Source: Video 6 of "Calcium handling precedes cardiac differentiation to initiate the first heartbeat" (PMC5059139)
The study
The authors image calcium and contraction in the forming heart of cultured mouse embryos, and in mouse embryonic stem cells differentiating into heart muscle cells as embryoid bodies (EBs, cell aggregates started in hanging drops). They also test drugs that block calcium channels and exchangers.

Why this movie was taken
It is part of the description of calcium signals in the stem cell model, for comparison with the embryo. It is a close view of a small region of one EB at day six of differentiation (caption; the main text cites it for day 7). No drug treatment is mentioned; which stem cell line was used is not stated. The EB is loaded with Cal-520, a dye that is brighter when calcium rises, shown in rainbow colours over the grey transmitted-light (DIC) image. Background was removed by subtracting the signal at a resting phase. Single panel, confocal, 20x objective, 10 frames per second; printed clock 0 to 9 sec. Scale bar 10 µm.

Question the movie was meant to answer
Does calcium change in cells of the EB at this stage, and if so where, how fast, and with what timing between cells?

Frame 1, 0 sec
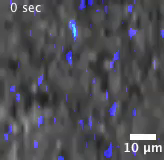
This embryoid body is a packed aggregate of differentiating mouse stem cells, and by day six of such cultures some cells are usually becoming cardiac mesoderm and early cardiomyocytes among other cell types. A resting cell keeps cytosolic calcium near 100 nM by pumping it out of the cell or into the endoplasmic/sarcoplasmic reticulum. Calcium rises when it enters through membrane channels such as L-type channels, or through sodium-calcium exchange running in reverse, or when it is released from stores. In mature heart muscle, gap junctions spread the electrical trigger so that neighbours fire together and contract. The question here is whether these immature cells fire at all, and whether they do so alone or in concert.

At this moment most of the tissue is at or near rest, since Cal-520 shows little calcium above the subtracted baseline. One patch stands out, about 7 µm long and 3 µm wide, so at most part of a small cell or a thin slice of one. Its signal is only modestly above baseline, so it could be a slight local calcium rise or, like the scattered fainter spots, residue from the subtraction. A single frame cannot tell whether the patch is rising, falling or steady, and cell borders are too indistinct to assign it to one cell.

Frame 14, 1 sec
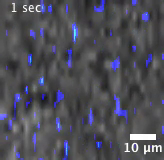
The tissue stays close to rest through this second: no cell-wide calcium transient develops, and no neighbouring cells rise together. The faint spots appear and vanish within one or a few tenths of a second without advancing from cell to cell, and they keep returning at the same sites while much of the tissue never shows any. A whole-cell transient in immature cardiomyocytes typically lasts several hundred milliseconds or more and fills the cytosol. Flicker tied to fixed places is more likely noise over dye-rich structures, or an imprint of the resting image that was subtracted, than calcium firing. Brief local releases from stores cannot be excluded: one compact patch, about 3 µm across, brightens and is gone roughly 0.2 s later.

The patch singled out earlier is the most persistent of these sites, wavering but present in nearly every frame, including now. That place may hold slightly higher calcium, but an imperfectly subtracted baseline is the simpler reading. This quiet second gives a baseline for recognising a real transient.

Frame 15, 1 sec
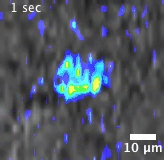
A cell-sized calcium transient has now begun in the quiet tissue. Within the same clock second, Cal-520 signal jumps from scattered flicker to one connected domain about 20 µm across, far larger and brighter than any earlier spot. This suggests that calcium has flooded most of the cytosol of one cell, or of two or three coupled cells: a dimmer seam beside the strong lobe on one flank could be a cell border. A dim pocket near the other end may be a nucleus or simply cytosol with less calcium.

A rise this fast probably reflects channel or exchanger entry, store release, or both; the movie cannot separate them. Signal peaks along one edge, but without the intervening steps this cannot be called the starting point. Surrounding tissue stays at baseline flicker, so firing is local so far and has not recruited the wider aggregate. Calcium alone does not show that this is a cardiomyocyte, and no contraction is evident.

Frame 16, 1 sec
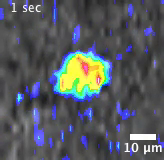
Calcium is still climbing in the same cell-sized domain: Cal-520 signal is now high almost throughout, while the outline stays about 20 µm across. Calcium entry and/or store release must still be outpacing removal by pumps and exchangers. The highest signal, earlier concentrated along one edge, now lies mostly in the interior and toward the opposite side, and parts of the first edge are slightly dimmer. That could be calcium sweeping across the cytosol as stores release in turn, with recovery beginning where it rose first, but two noisy frames do not establish a wave.

The dim pocket has filled, so it was not a fixed calcium-free space; a nucleus filling late through its pores remains possible. The seam has also blurred, which weakens my suggestion of a cell border and makes a single cell more likely, though tightly coupled cells are not excluded. Neighbours show only baseline flicker, so the transient remains confined, and no contraction is evident.

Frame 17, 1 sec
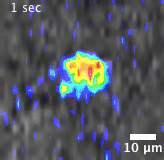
Calcium removal is now overtaking supply in parts of the firing domain, so the transient has passed its peak there while the core stays high. Cal-520 signal has fallen sharply along one flank and the adjoining margin, where shallow dim notches already showed, yet much of the interior is as bright as before. Reuptake into stores and extrusion by membrane pumps and sodium-calcium exchange probably drive this fall. Margins may clear first because they have more membrane per volume, or because they are thinner in the optical section; they may also simply have risen first.

A small patch at the corner remains raised, separated from the core by a strip of much lower calcium. It could be a slower-clearing part of the same cell or a coupled neighbour, so the single-cell reading is less secure again. The smaller bright area reflects falling calcium, not evidence of contraction. The surrounding tissue shows only flicker, so the transient has still not spread.

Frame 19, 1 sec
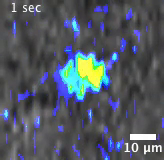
The firing domain is now in net recovery, with pumps and exchangers removing calcium faster than entry and store release supply it. Over about 0.2 s Cal-520 signal loses its highest levels throughout the core, and the half next to the earlier corner patch drops to intermediate levels while the opposite half stays higher. This uneven decline could reflect one cell clearing faster where it is thinner in the optical section, or two coupled cells recovering at different rates.

I made too much of the sharp flank loss: signal there partly returned within a tenth of a second before this broader fall, so noise contributed, and the corner patch has since faded into the dimmer half. It is therefore weak evidence for a separate cell.

Calcium remains well above baseline, so the decline is slower than the abrupt onset, as expected when fast influx or release is followed by slower transport. Neighbours still only flicker, and no contraction is evident.

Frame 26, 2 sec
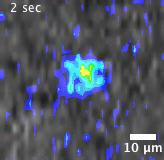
The firing cell has stopped recovering quickly and now holds calcium on a plateau. After the early fall of the first few tenths of a second, Cal-520 signal stays at an intermediate level for about 0.6 s and loses only about a fifth of it, with small brighter spots that shift between frames like noise. A level this flat means that supply almost balances removal. Continued entry through channels or the exchanger, or continued store release, would hold it up, as a prolonged depolarisation does in heart cells. Calcium coming off cytosolic buffers and the dye could add to it, but would be expected to give a gradual decline.

The two halves are closer in level than before, yet the same half stays slightly higher in every frame. A thicker or more heavily loaded part of one cell would do that as well as a second cell; a dark slot between them lasted only an instant. The outline remains about 20 µm across, so the territory is not retreating from one end.

Neighbours show only flicker. The transmitted-light texture around the cell stays in place to within about 0.1 µm, although the calcium overlay hides the cell itself. The transient remains local, with no visible contraction of its surroundings.

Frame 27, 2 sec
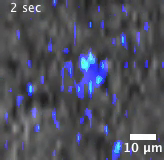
The firing cell's calcium plateau ends abruptly. Within a tenth of a second Cal-520 signal drops from intermediate levels across the whole domain to just above baseline, a larger fall than in the preceding 0.6 s. This suggests that whatever was supplying calcium, membrane entry or store release, has switched off, as it would when a depolarised cell repolarises, and that pumps and exchangers then clear the cytosol quickly. It argues against sluggish removal as the reason the transient lasted so long. Because faint signal is cut off near baseline, the display may exaggerate the step.

One flank is down to fragments no brighter than the surrounding flicker, while a connected remnant about 10 by 17 µm persists over the rest, including the previously brightest interior. That half was already slightly higher, so an even fall would leave it visible last; a thicker part of one cell or a coupled neighbour would both look like this.

The transient has lasted about 1.2 s, much longer than in mature mouse cardiomyocytes. In more advanced cardiomyocytes from mouse embryonic stem cells, calcium transients last about 0.2 s at half height, or 0.6 s without the ryanodine receptor (PMC6042741). A compact bright patch elsewhere is too brief to call a second firing cell. No spread or contraction is visible.

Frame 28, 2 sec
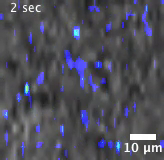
The firing cell has essentially returned to resting calcium, only about 0.2 s after its plateau ended, as pumps and exchangers finish a quick clearance. The brighter Cal-520 spots left in the domain are gone, and only a thin, broken remnant barely above baseline survives, hard to tell from the flicker around it.

The remnant now reaches into the flank that had looked cleared, while much of the half that had seemed slower is at rest. The halves therefore finish together. The steady difference between them during the transient was real but small, and fits one cell that is thicker or more heavily loaded with dye on one side at least as well as a second, slower cell.

Two compact spots outside the domain, each 2–5 µm long, appear at nearly the same sites in both frames, one brighter and one dimmer. Both sites have flickered since before the transient, and one is the patch singled out at the start, so they do not report a response to it. One transient has run its course without recruiting neighbours or visibly moving the tissue. Whether the cell fires again will show if this is repetitive activity.

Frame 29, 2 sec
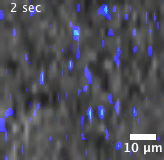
The cell that fired is now at rest as far as Cal-520 can show. The last connected remnant has broken into separate specks no larger or brighter than those across the rest of the tissue. Pumps and exchangers have therefore brought cytosolic calcium back to about its starting level within roughly 0.3 s of the end of the plateau. Stores may still be refilling, and channels or release sites may still be recovering, but neither is visible here.

One compact spot outside the domain, about 3 by 5 µm, stays at the same site at similar brightness, while the brightest spot of the previous frame has all but vanished. The persistent one is the patch that has flickered since the start of the movie, before and during the transient alike, so it is most likely a dye-rich or imperfectly subtracted spot rather than a cell responding; the other was probably noise. A few new specks near the former domain are too small to count as renewed firing.

No neighbour has fired after this cell, which argues against even a delayed spread so far, and no contraction is evident.

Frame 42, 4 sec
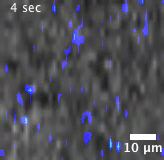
The tissue stays at rest for more than a second after the transient, with no cell filling with calcium again and no neighbour firing. If the cell that fired is a pacemaking one, its cycle is longer than the pause seen so far, perhaps while stores refill and channels recover, but one transient cannot show a rhythm.

The persistent compact spot outside the former domain goes on wavering. Its Cal-520 signal is strong in some frames, over an area up to about 3 by 8 µm, and weak in the frames between them, so it flickers rather than staying high; only a weak, irregular patch is there now. It behaved the same way before the first transient. Noise on top of a fixed dye-rich or offset spot explains this best, though small local releases from stores cannot be excluded. It does not spread, and no contraction is visible.

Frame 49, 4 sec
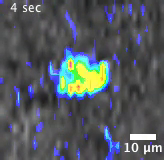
A second cell-sized calcium transient has begun in the same territory that fired before, so its activity repeats. The tissue stays at flicker level for about 0.6 s, then Cal-520 signal fills a domain about 20 µm across within roughly 0.1 s and is already close to the height of the first peak. The two onsets are about 3.3 s apart, and the cell was at rest for nearly 2 s of that, which gave time for store refilling and channel recovery. Spontaneous depolarisation or cycling store release could drive such firing, but two events cannot establish a regular rhythm.

The rise shows no visible ramp or precursor spot, though a small one would be lost below the display cutoff. Signal is again highest toward the same edge as at the first onset. That edge may be where the rise starts, but line-by-line scanning during such a fast rise could tilt the picture in the same way. Calcium is patchier in one half, around a dim pocket much like the one at the first onset. This revives a nucleus filling late, or uneven release, as explanations. Neighbours show only flicker, and no contraction is visible.

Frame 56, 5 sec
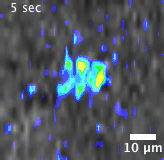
The firing cell completes its second calcium peak and settles onto a plateau, with removal first overtaking entry and store release within a few tenths of a second. Cal-520 signal first rises further and fills most of the domain. It then drops to intermediate levels by about 0.4 s and afterwards only wavers, keeping much the same territory. This repeats the first transient's abrupt rise, early fall and plateau, as expected if the same entry or release machinery has recovered and fired again.

A dim pocket fills partly at the peak, then returns near the same site in several successive frames. That weakens my late-filling nucleus idea, since a nucleus would usually clear late too. Sparse dye, an organelle or a gap between cells would fit better. A notch beside it also recurs, which keeps two coupled cells possible; the second slot, new in this frame, may be noise.

A thin streak just outside recurs during the transient, but that site flickers in most frames when the cell is at rest as well, so it does not show calcium passing into a process or a neighbour. No wider spread or contraction is visible.

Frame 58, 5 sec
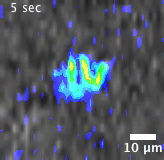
The firing cell holds calcium on the plateau of its second transient, with entry, release from stores or buffers, and removal nearly balanced over these 0.2 s. Cal-520 signal stays well above baseline across the same roughly 20 µm territory, with no clear net fall in the core.

One flank has dropped to low signal in this frame, around the site of the recurring dim pocket. Recovery may be advancing faster there, perhaps because the cell is thinner in section, but a similar flank loss in the first transient partly reversed within a tenth of a second.

The slots that seemed to divide the domain into three lobes largely filled a tenth of a second later, and the gaps now sit at slightly different places, so any single gap is mostly noise. Taken over several frames, however, the plateau has a stable interior: the same brighter core and dimmer pockets recur as in the first plateau. That points to fixed structure, such as thickness, organelles, uneven dye or a border between cells, or to a fixed imprint of the subtraction. The number of cells remains unresolved. Neighbours only flicker, and no contraction is evident.

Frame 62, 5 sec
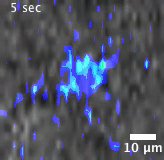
The firing cell leaves the plateau of its second transient and enters a clear decline, with calcium removal now outweighing any remaining entry or store release. Cal-520 signal holds at intermediate levels for about 0.3 s, then drops by about a third across the whole domain in the last tenth of a second, after a plateau of about 0.8 s that barely declined. Nearly all the higher levels go at once, in both halves. This fits supply switching off throughout the cell, followed by clearance by pumps and exchangers, rather than a retreat from one end. One noisy frame may exaggerate the step, however.

The flank I thought was recovering faster partly refilled within a tenth of a second, so that reading does not hold. The territory stays about 20 µm across, and the second transient is following the first's course of peak, plateau and sudden end.

The thin streak beside one corner now adjoins the domain. Its site flickers in most resting frames too, so the contact is probably chance overlap and gives no good evidence for a process or a coupled neighbour. The wider tissue only flickers, with no visible contraction.

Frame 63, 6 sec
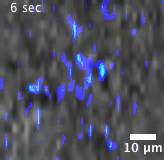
The firing cell is close to resting calcium for the second time, as pumps and exchangers clear most of what remained of the transient. In another tenth of a second Cal-520 signal has halved again, from intermediate levels to separate fragments, most of them barely above baseline, within the former 20 µm territory. Losses occur in both halves, supporting clearance throughout the cell. The few brighter remnants may be slower-clearing parts, but an even decline would also break up like this near the display cutoff, so they do not mark separate cells.

The streak beside one corner is reduced to a small, weak patch, within the range of flicker its site shows at rest, so this is no evidence that it follows the cell's calcium.

The second transient has thus followed the first's course of fast rise, early fall, plateau and quick clearance, so the sequence is reproducible here. Removal is fast once it dominates; the length of each transient comes mainly from the plateau. Small patches elsewhere, including some at recurring sites, do not grow to cell size. No neighbour has fired, and no contraction is evident.

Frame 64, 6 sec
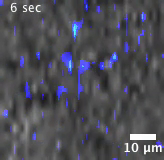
The firing cell is now practically back at resting calcium after its second transient, as pumps and exchangers remove the last of the excess. The whole event lasted about 1.5 s, and the final clearance took only about 0.3 s. Within its former territory, the linked Cal-520 fragments of the previous frame thin to a few separate pieces, almost all barely above baseline, and the middle is at rest. The brighter remnants I suggested might be slower-clearing parts have mostly faded, while another piece has strengthened slightly, so they were largely noise on a nearly even decline.

The return to baseline between firings makes a lasting calcium overload unlikely, and leaves the cell able to fire again once its channels and stores recover, though that recovery cannot be seen here.

A patch outside the territory, about 4 by 7 µm, is present in both frames. It is the site that has flickered since the start of the movie, with or without a transient, so it is more likely a dye-rich or imperfectly subtracted spot than a local calcium rise. No neighbour has fired, and no contraction is evident.

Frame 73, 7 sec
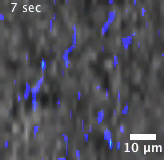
The firing cell stays at rest for most of a second, with no third transient yet. The last connected Cal-520 fragments within its territory have dispersed, leaving isolated specks and a weak patch at one edge that comes and goes. Its stores and channels may be recovering, but that cannot be seen here. Only about 2.4 s have passed since the second onset, less than the earlier interval of about 3.3 s, so this silence does not yet tell against repetitive firing.

A thin, branched streak 15–20 µm long now lies beside the former domain. It is barely above baseline and fills no cell body. Much of it was already there a tenth of a second earlier, and pieces of it flicker at that site throughout this interval, so it is probably noise over something fixed, such as a thin process or a dye-rich border, rather than a new calcium rise.

The patch noted outside the territory fades and brightens between frames, as it has from the start, which makes a sustained local rise unlikely. No neighbour has fired, and no contraction is evident.

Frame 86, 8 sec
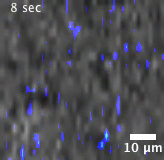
The tissue stays at rest for just over a second, and the cell that fired twice does not start a third transient. About 3.6 s have now passed since its second onset, slightly more than the 3.3 s between the first two, so strictly regular firing would already have produced another transient. A small lengthening of the cycle is still possible. Its channels and stores may still be recovering, but rest looks the same in Cal-520 whether a cell is about to fire or not.

The branched streak beside its territory breaks up within a few tenths of a second. Parts of it return at the same site, and only small pieces remain now. This recurrence supports something fixed there, perhaps a thin process or a dye-rich membrane region. Brighter resting dye gives larger noise after subtraction, so recurrence alone does not show calcium release. Another patch, a few µm long, also recurs without growing or spreading.

No neighbour fires, and no contraction is evident.

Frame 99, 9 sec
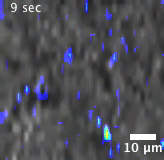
The tissue stays at rest through this last second, and the cell that fired twice does not start a third transient. Nearly 5 s have now passed since its second onset, against about 3.3 s between the first two, so its firing is slower than that interval suggested, or irregular. An immature cell might need longer to refill its stores or to depolarise to threshold again, but neither can be seen here.

In the last half second the tissue texture across the whole field jumps from side to side on alternate frames, by up to about 1 µm each way. Every part moves together and reverses each tenth of a second, with no calcium transient. That is faster than embryoid bodies usually beat and is more likely vibration or scan jitter than contraction.

Two small sites show more than the faintest flicker. One patch about 5 µm across brightens, shrinks within a few tenths of a second and disappears. The other, about 3 by 6 µm, waxes and wanes and is now the brightest spot in the field. The shaking shifts dye-rich structures off the subtracted baseline, which could make this spot by itself; brief local store release is possible but unsupported, and neither site has filled a cell.

No neighbour fires, so the cell-wide transients have remained local throughout.

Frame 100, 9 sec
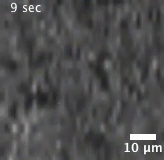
The tissue gives no new calcium evidence here, because Cal-520 signal vanishes everywhere at once, including the faintest flicker. Separate cells would not all clear their calcium in the same step. This is most likely the resting frame used for the subtraction, which cancels itself; the same study's day-eight embryoid body movie also goes almost blank in its last frame. The fate of the brightest small spot of the previous frame therefore stays unknown.

The tissue texture steps sideways by about 1 µm across the field, back close to its usual position. This is the last of the frame-to-frame jumps of the past half second, so it looks like vibration or scan jitter rather than a contraction or a tug from elsewhere. If this one frame served as the baseline, its own noise would be stamped on all the others, which would help explain why the small patches keep returning at fixed sites.

What holds is two cell-sized transients at one site, about 3.3 s apart, each with a fast rise, a plateau and a quick end, and with no neighbour joining. This fits an immature cell firing spontaneously beside neighbours that are weakly coupled to it or unable to fire, though the movie shows neither its identity nor its calcium source.

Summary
A resting cell keeps cytosolic calcium low. Entry through channels or exchangers, or release from stores, raises it, and pumps and exchangers clear it again. In this day-six embryoid body, the tissue first shows only flicker near baseline, which keeps returning at fixed sites and is probably noise or subtraction residue. Within clock 1 sec, calcium fills a domain about 20 µm across in 0.1–0.2 s, probably one cell or a few tightly coupled ones. Calcium peaks, falls within about 0.4 s to an intermediate level, holds there for about 0.6 s, and then collapses to rest in about 0.3 s during clock 2 sec. The same domain rests for nearly 2 s and fires again late in clock 4 sec. This second transient repeats the sequence, with a plateau of about 0.8 s, and is over within clock 6 sec. No third transient follows in the nearly 5 s after the second onset. No neighbour of similar size fires, and the tissue around the domain does not move with either transient. Near the end the whole field shakes from side to side on alternate frames, probably from vibration or scan jitter. The final frame lacks calcium signal everywhere at once, probably because it is the subtracted resting frame, so it says nothing about the cells.

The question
The movie partly answers the question. Calcium does change: one cell-sized domain fires twice, with onsets in clock 1 and 4 sec, about 3.3 s apart. Each transient rises within 0.1–0.2 s and lasts about 1.2–1.5 s. The 1 sec frame shows the filled domain, the early 4 sec frame shows rest between events, and the 6 sec frame shows late recovery. On timing between cells, no neighbour in this small field joins either transient, so firing here is local. Two events cannot establish a rhythm, and the domain's cell number, identity, starting point and calcium source remain unresolved.

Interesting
1. Each transient has a plateau that ends abruptly. Cal-520 signal barely falls for 0.6–0.8 s and then clears in about 0.3 s, so removal is fast once it dominates. This suggests that continued entry or release holds calcium up and then switches off, perhaps as the cell repolarises. Confidence is good for the shape, which both events share, though the display cutoff sharpens the end; the cause is a guess. For comparison, more advanced cardiomyocytes from mouse embryonic stem cells have transients of about 0.2 s at half height, or 0.6 s without the ryanodine receptor (PMC6042741). Simultaneous voltage imaging, with L-type channels, the exchanger and store release blocked separately, would test it.

2. The domain fires twice about 3.3 s apart, then stays silent for nearly 5 s. Its pacemaking may be irregular, or it may fire in bursts. Confidence is low with two events. Recordings lasting minutes, paired with voltage imaging, would show whether depolarisation sets the timing.

3. The transients recruit no neighbours and produce no visible contraction. Weak gap-junction coupling, neighbours that cannot fire, or immature sarcomeres are possible. Confidence is moderate for local firing. It is low for absent contraction, because the surroundings hold still to about 0.1 µm but the calcium overlay hides the cell itself. Dye-transfer assays, connexin and sarcomere staining after imaging, and a cardiac reporter line would test this.

4. Both rises look strongest at the same edge in their first frame, and both plateaus share the same interior pattern. This could mark a fixed starting site and cell structure, but line-by-line scanning and the subtracted frame could produce either. Confidence is low; faster imaging with the scan direction rotated would decide.

